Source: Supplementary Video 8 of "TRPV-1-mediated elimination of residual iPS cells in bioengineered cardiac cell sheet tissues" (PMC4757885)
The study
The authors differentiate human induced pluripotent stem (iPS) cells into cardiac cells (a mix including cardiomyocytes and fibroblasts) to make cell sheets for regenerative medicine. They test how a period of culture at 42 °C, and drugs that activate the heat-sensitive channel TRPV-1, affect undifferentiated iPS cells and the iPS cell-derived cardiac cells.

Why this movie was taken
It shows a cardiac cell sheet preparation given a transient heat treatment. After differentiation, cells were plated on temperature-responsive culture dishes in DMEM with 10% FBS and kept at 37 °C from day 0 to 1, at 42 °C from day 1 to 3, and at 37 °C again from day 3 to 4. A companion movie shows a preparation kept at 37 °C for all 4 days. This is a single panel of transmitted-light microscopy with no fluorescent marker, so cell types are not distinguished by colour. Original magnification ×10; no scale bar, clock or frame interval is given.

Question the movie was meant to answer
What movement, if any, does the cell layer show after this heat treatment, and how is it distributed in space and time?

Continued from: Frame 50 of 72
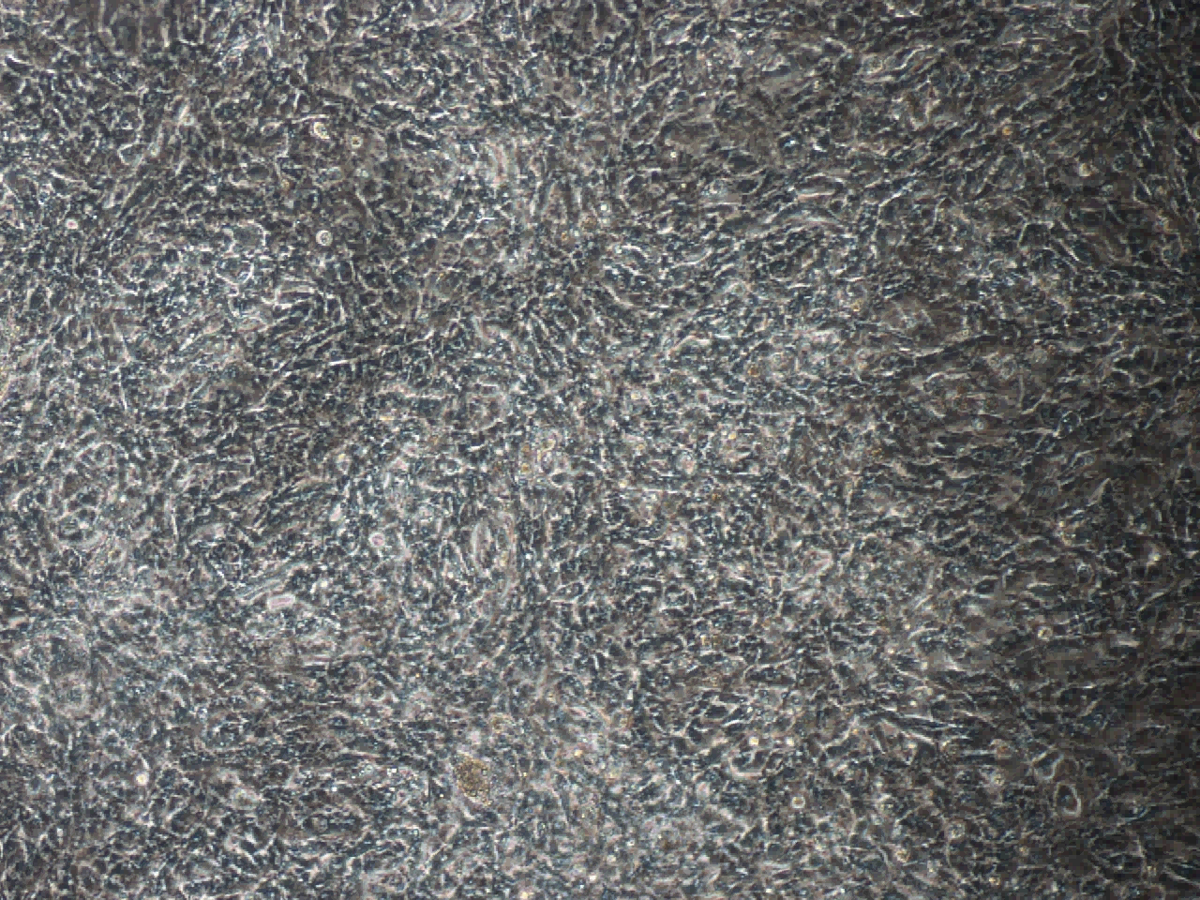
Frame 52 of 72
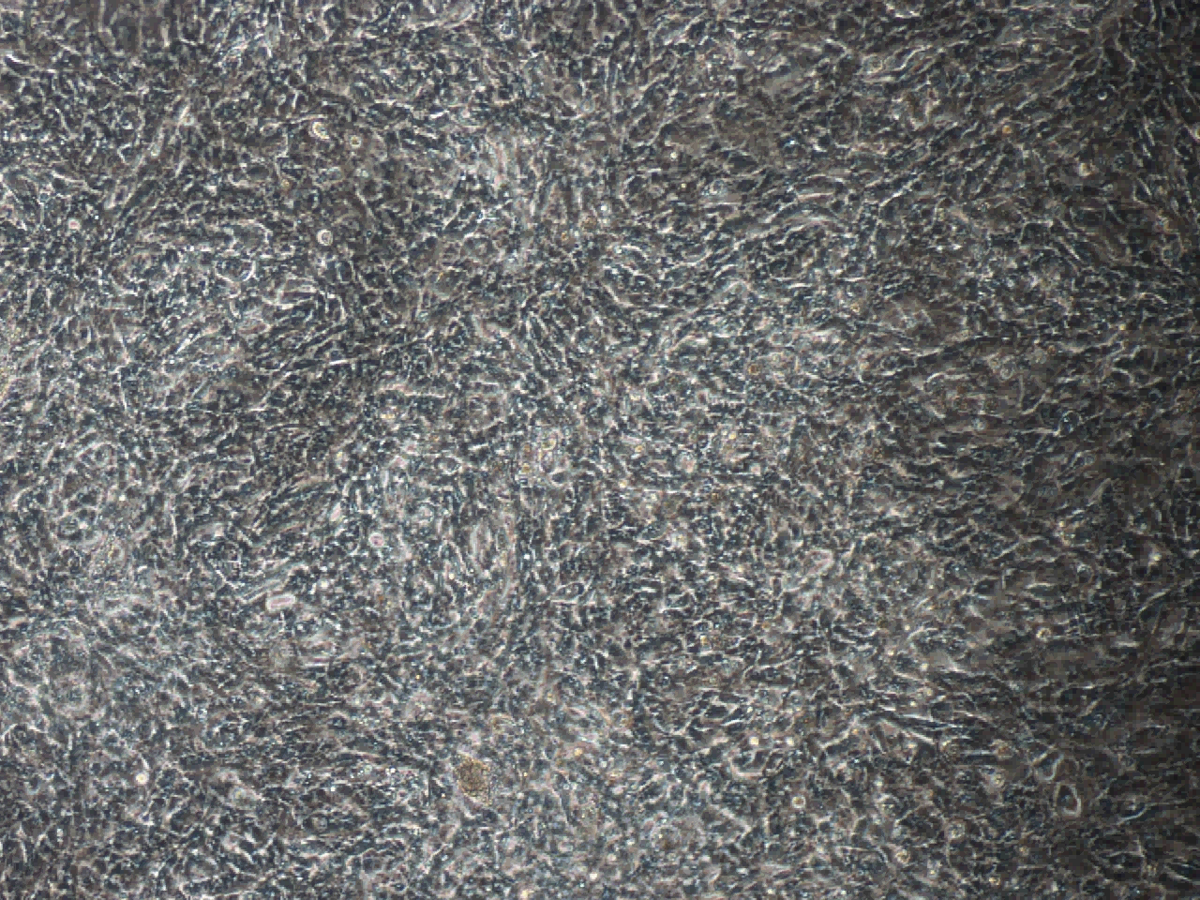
The cardiomyocytes hold their contraction in frame 51 and relax by frame 52. In frame 51 the left of the sheet has let go of about a fifth of its displacement, the centre about a tenth and the dimmer side almost none. By frame 52 all of them have slid back to within about a twelfth of the contracted distance, and the cell borders have regained their resting appearance.

Release therefore starts on the side that contracted first, as in the first and third beats. This repeated order, early start and early release, fits a contraction passing from left to right with a lag shorter than one frame. Stretched neighbours return with the relaxing cells, the recoil expected when calcium falls and passive tension pulls the tissue out again.

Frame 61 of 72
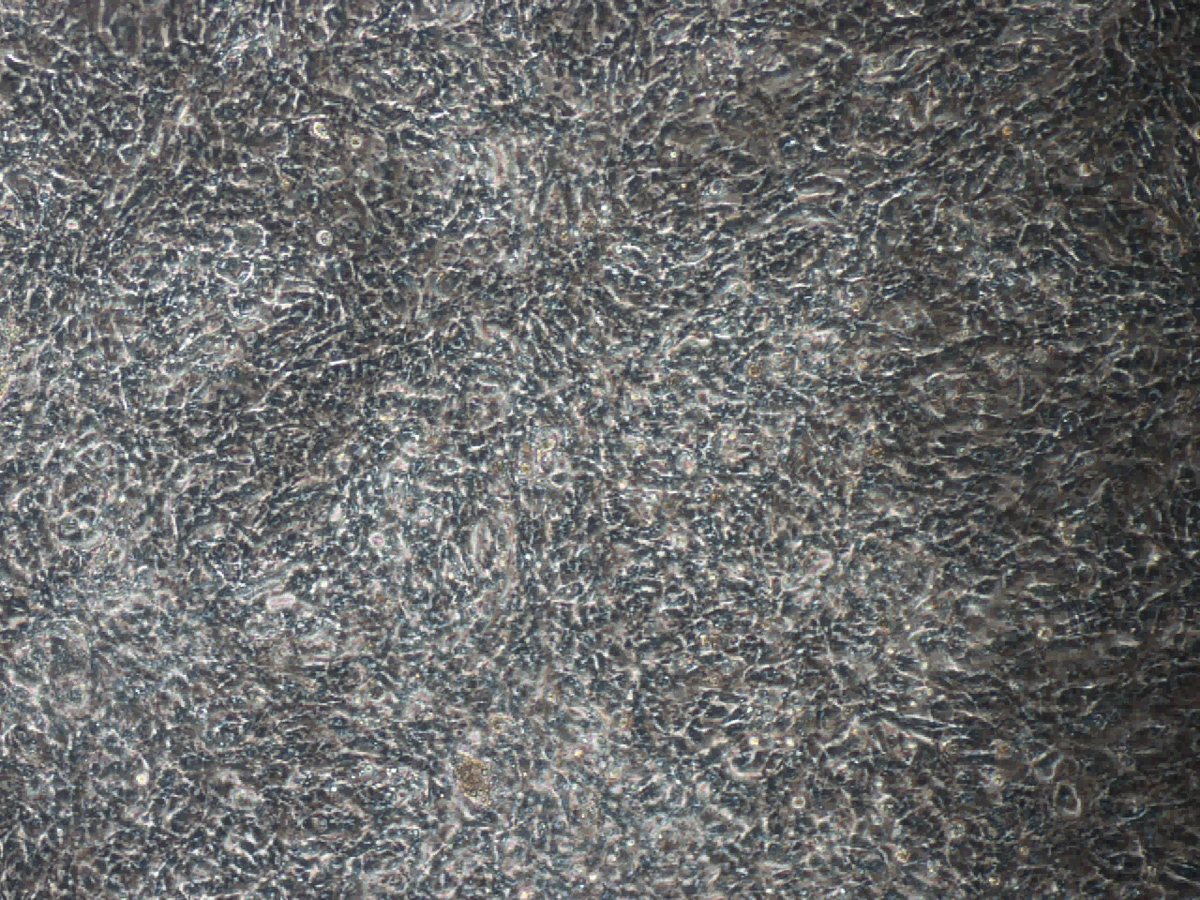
The cardiomyocytes rest through frame 60 and contract for a sixth time at frame 61. Cells hold their resting positions from about frame 53 onward; then, in one step, the patch beside the lower rounded cell is pulled toward its centre, the central stream and facing tissue converge near the small rounded cell, and the right-hand group draws together.

The same neighbours are tugged in the same directions as in the five earlier contractions, eleven frames after the last. The successive intervals of twelve, eleven, eleven, twelve and eleven frames vary by no more than the sampling step, so the pacemaker is steady. The pattern and extent of shortening are also much the same as at the start, so these cardiomyocytes show no sign of tiring or of losing coupling over the movie so far.

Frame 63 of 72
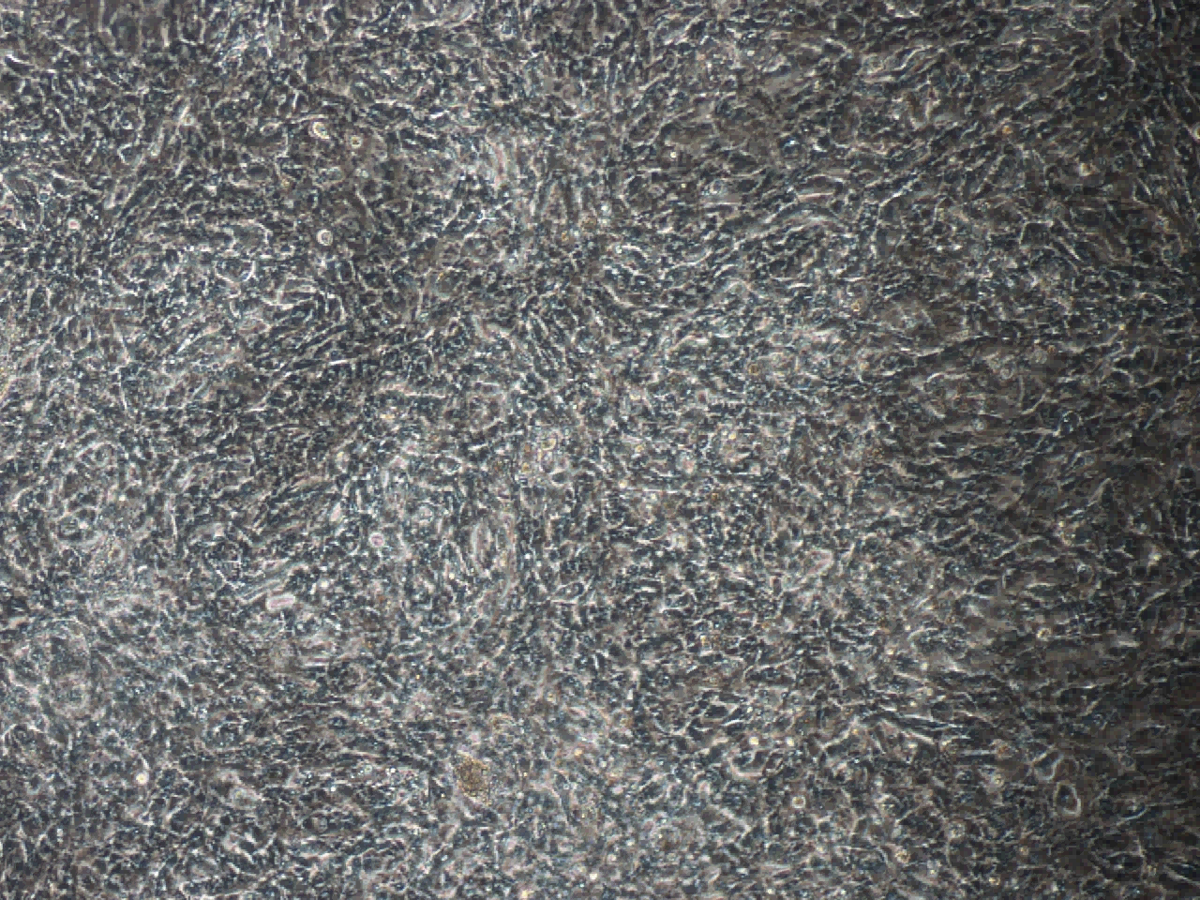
The cardiomyocytes stay contracted in frame 62 and relax by frame 63. At frame 62 the central stream and the group on the dimmer side keep their full inward displacement, while the left has just begun to give way. At frame 63 the cells slide back everywhere, leaving about a fifth of the displacement, and slightly less on the left.

The recoil again retraces the contraction, so the recurring interval can be read as a beat interval, about eleven frames, even though the frame time is unknown. The left leads the release once more. Held shortening followed by prompt relaxation shows that the coupled cycle of calcium release, force and calcium removal is intact in this heat-treated tissue.

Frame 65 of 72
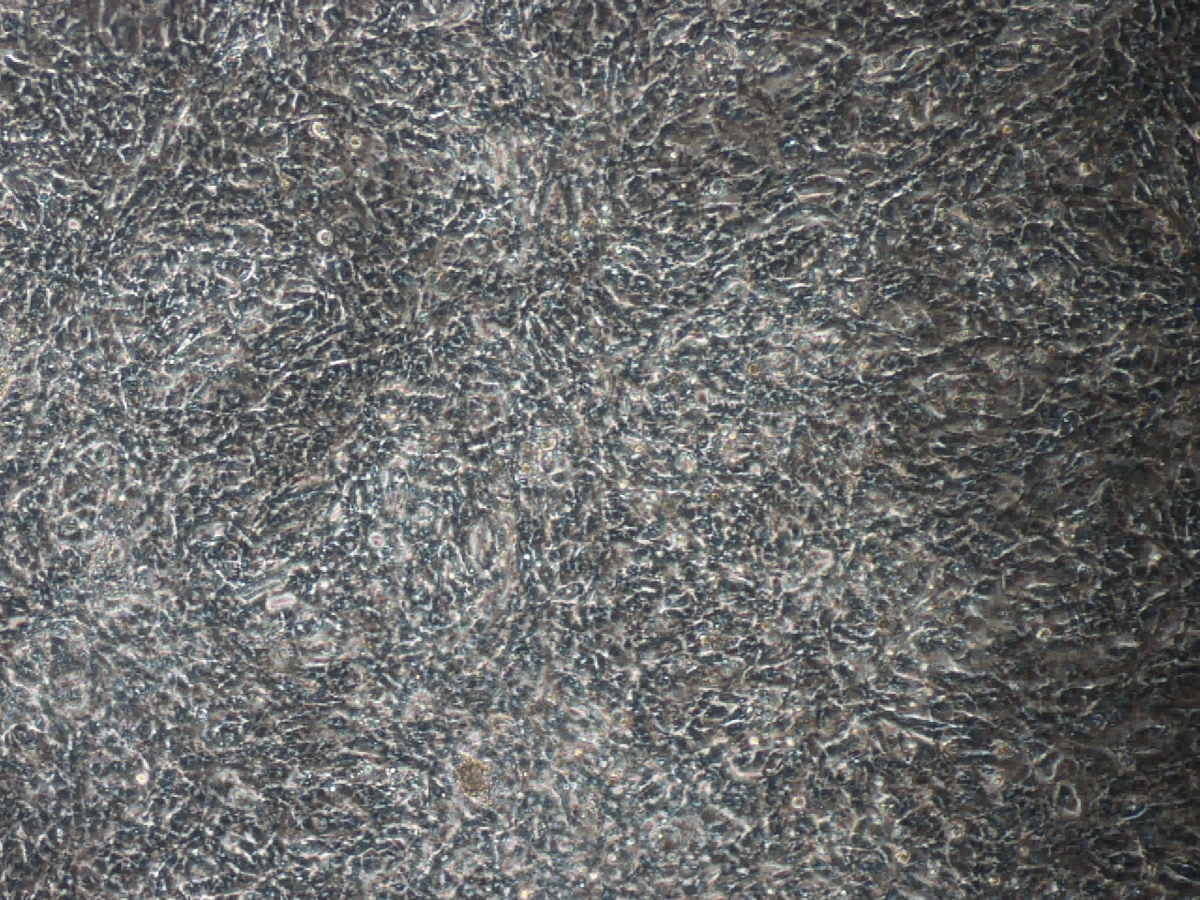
The cardiomyocytes finish relaxing over these two frames. The small pull left at frame 63 fades through frame 64 and is essentially gone by frame 65, with the arched cells of the central stream, the fan of slender processes and the left patch back in their resting places.

This slower tail follows the rapid release and is what elastic tissue should do as the last crossbridges detach and adhesions, matrix and passive neighbours settle to resting tension. No group remains shortened and none begins a new contraction on its own, so the field passes together into its resting phase.

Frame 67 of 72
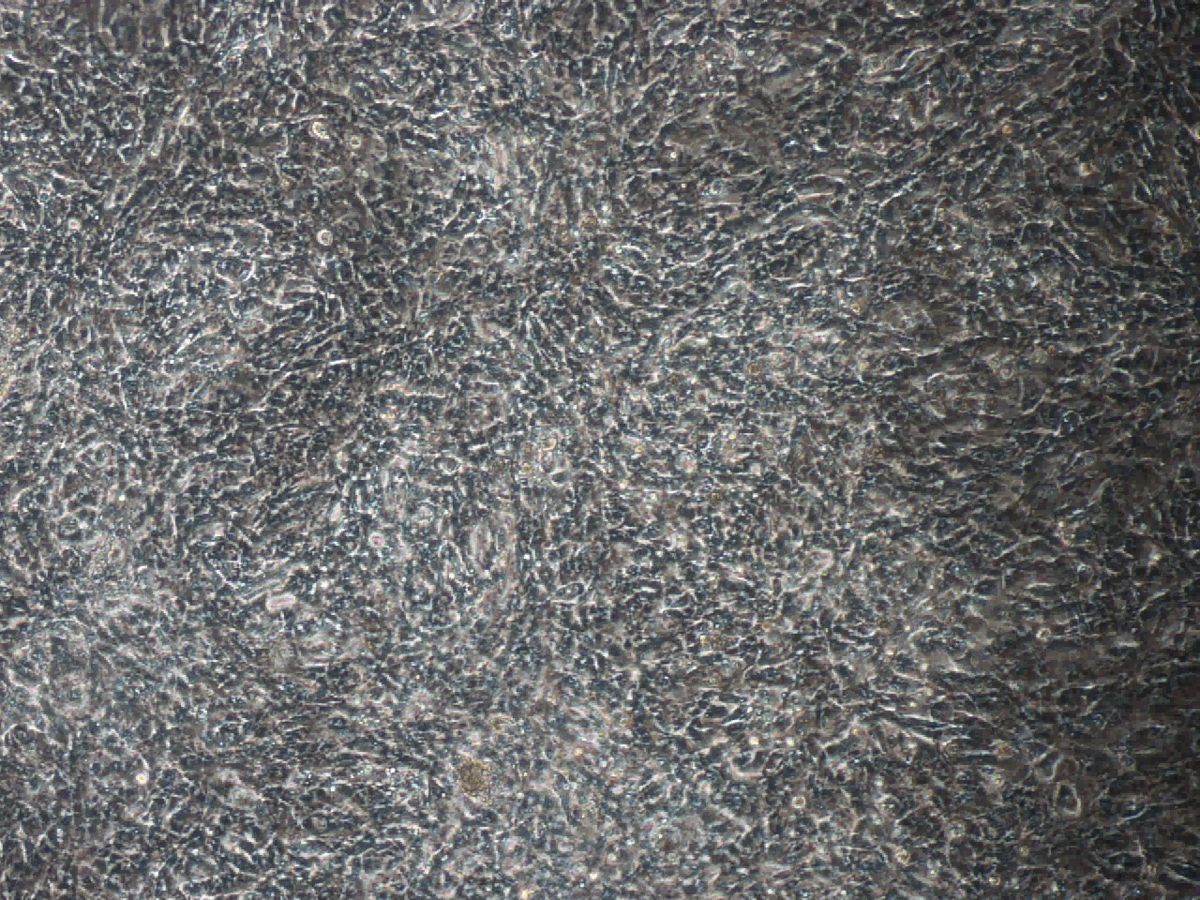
The cardiomyocytes rest between beats over these two frames, and no cell group moves. In the centre of the sheet the fan of slender processes and the refractile cluster, which are carried by roughly a tenth of a rounded cell's diameter or less during contractions, stay exactly in place.

This stillness is diastole in tissue already seen to beat: only four to six frames have passed since the last contraction, and earlier rests lasted about seven or eight. Pacemaking cells are probably depolarising slowly while the rest of the layer waits, relaxed and under steady adhesion tension. The absence of any stray twitch again suggests that no independent pacemaker is competing within this field.

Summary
The heat-treated cardiac layer beats. Its cardiomyocytes contract six times, first fully seen at frames 4, 16, 27, 38, 50 and 61, about every 11.4 frames, with long motionless rests between. Each time, depolarisation presumably lets in calcium and sarcomeres shorten, and several groups of cells draw together: a patch beside the lower rounded cell, the central stream and the tissue facing it, and a group on the dimmer side. Cells move by up to about a sixth of a rounded cell's diameter. Opposing pulls cancel, so the sheet as a whole does not shift, and tissue between the groups is stretched. The cells stay drawn in for one or two frames, then slide back along the same path to their resting places. The displacement pattern is nearly identical in all six beats. The left of the sheet starts slightly early at frames 15, 26 and 49 and begins to release first at frames 5, 28, 51 and 62. The layer remains intact and adherent throughout.

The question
The movie answers it for this field: after heat treatment the layer makes small, regular, reversible contractions. A fifth to a quarter of the field moves clearly at the peak of most beats, most in the centre, then the left, and least but still definitely on the right. Intervals are 12, 11, 11, 12 and 11 frames. Image refreshes also redraw cell borders, but at frames 31 and 46 they move nothing, so they do not explain the beats. Without a frame interval there is no beat rate. The 37 °C companion also beats, with a contraction about every four frames and about half its field moving clearly. If both were recorded at the same speed, the heated layer beats about three times more slowly. One field of each, at possibly different density, confluence or temperature during filming, cannot show that heat caused the difference.

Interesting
First, the left leads both contraction and release, with a lag under one frame. Excitation may travel from left to right through gap junctions. Confidence is moderate for the mechanical order and low for the electrical one, because in other iPS cell-derived cardiomyocyte sheets contraction started at several sites although excitation spread in one direction (PMC7511828). Fast voltage or calcium imaging, with and without a gap-junction blocker, would decide.

Second, contracting groups shrink locally by about 3% while tissue between them stretches by up to about 2%. The stretched tissue may be fibroblasts or weaker cardiomyocytes pulled by stronger neighbours. Confidence is low to moderate; staining the same field for cardiac troponin T and vimentin and matching it to the strain map would test this.

Third, the layer moves less, and in fewer frames, than its 37 °C companion. Heat might have slowed pacemaking or weakened contraction, or the preparations may simply differ. Confidence is low; timed recordings of several sheets before and after heat, and pacing at one common rate, would separate rate from strength.

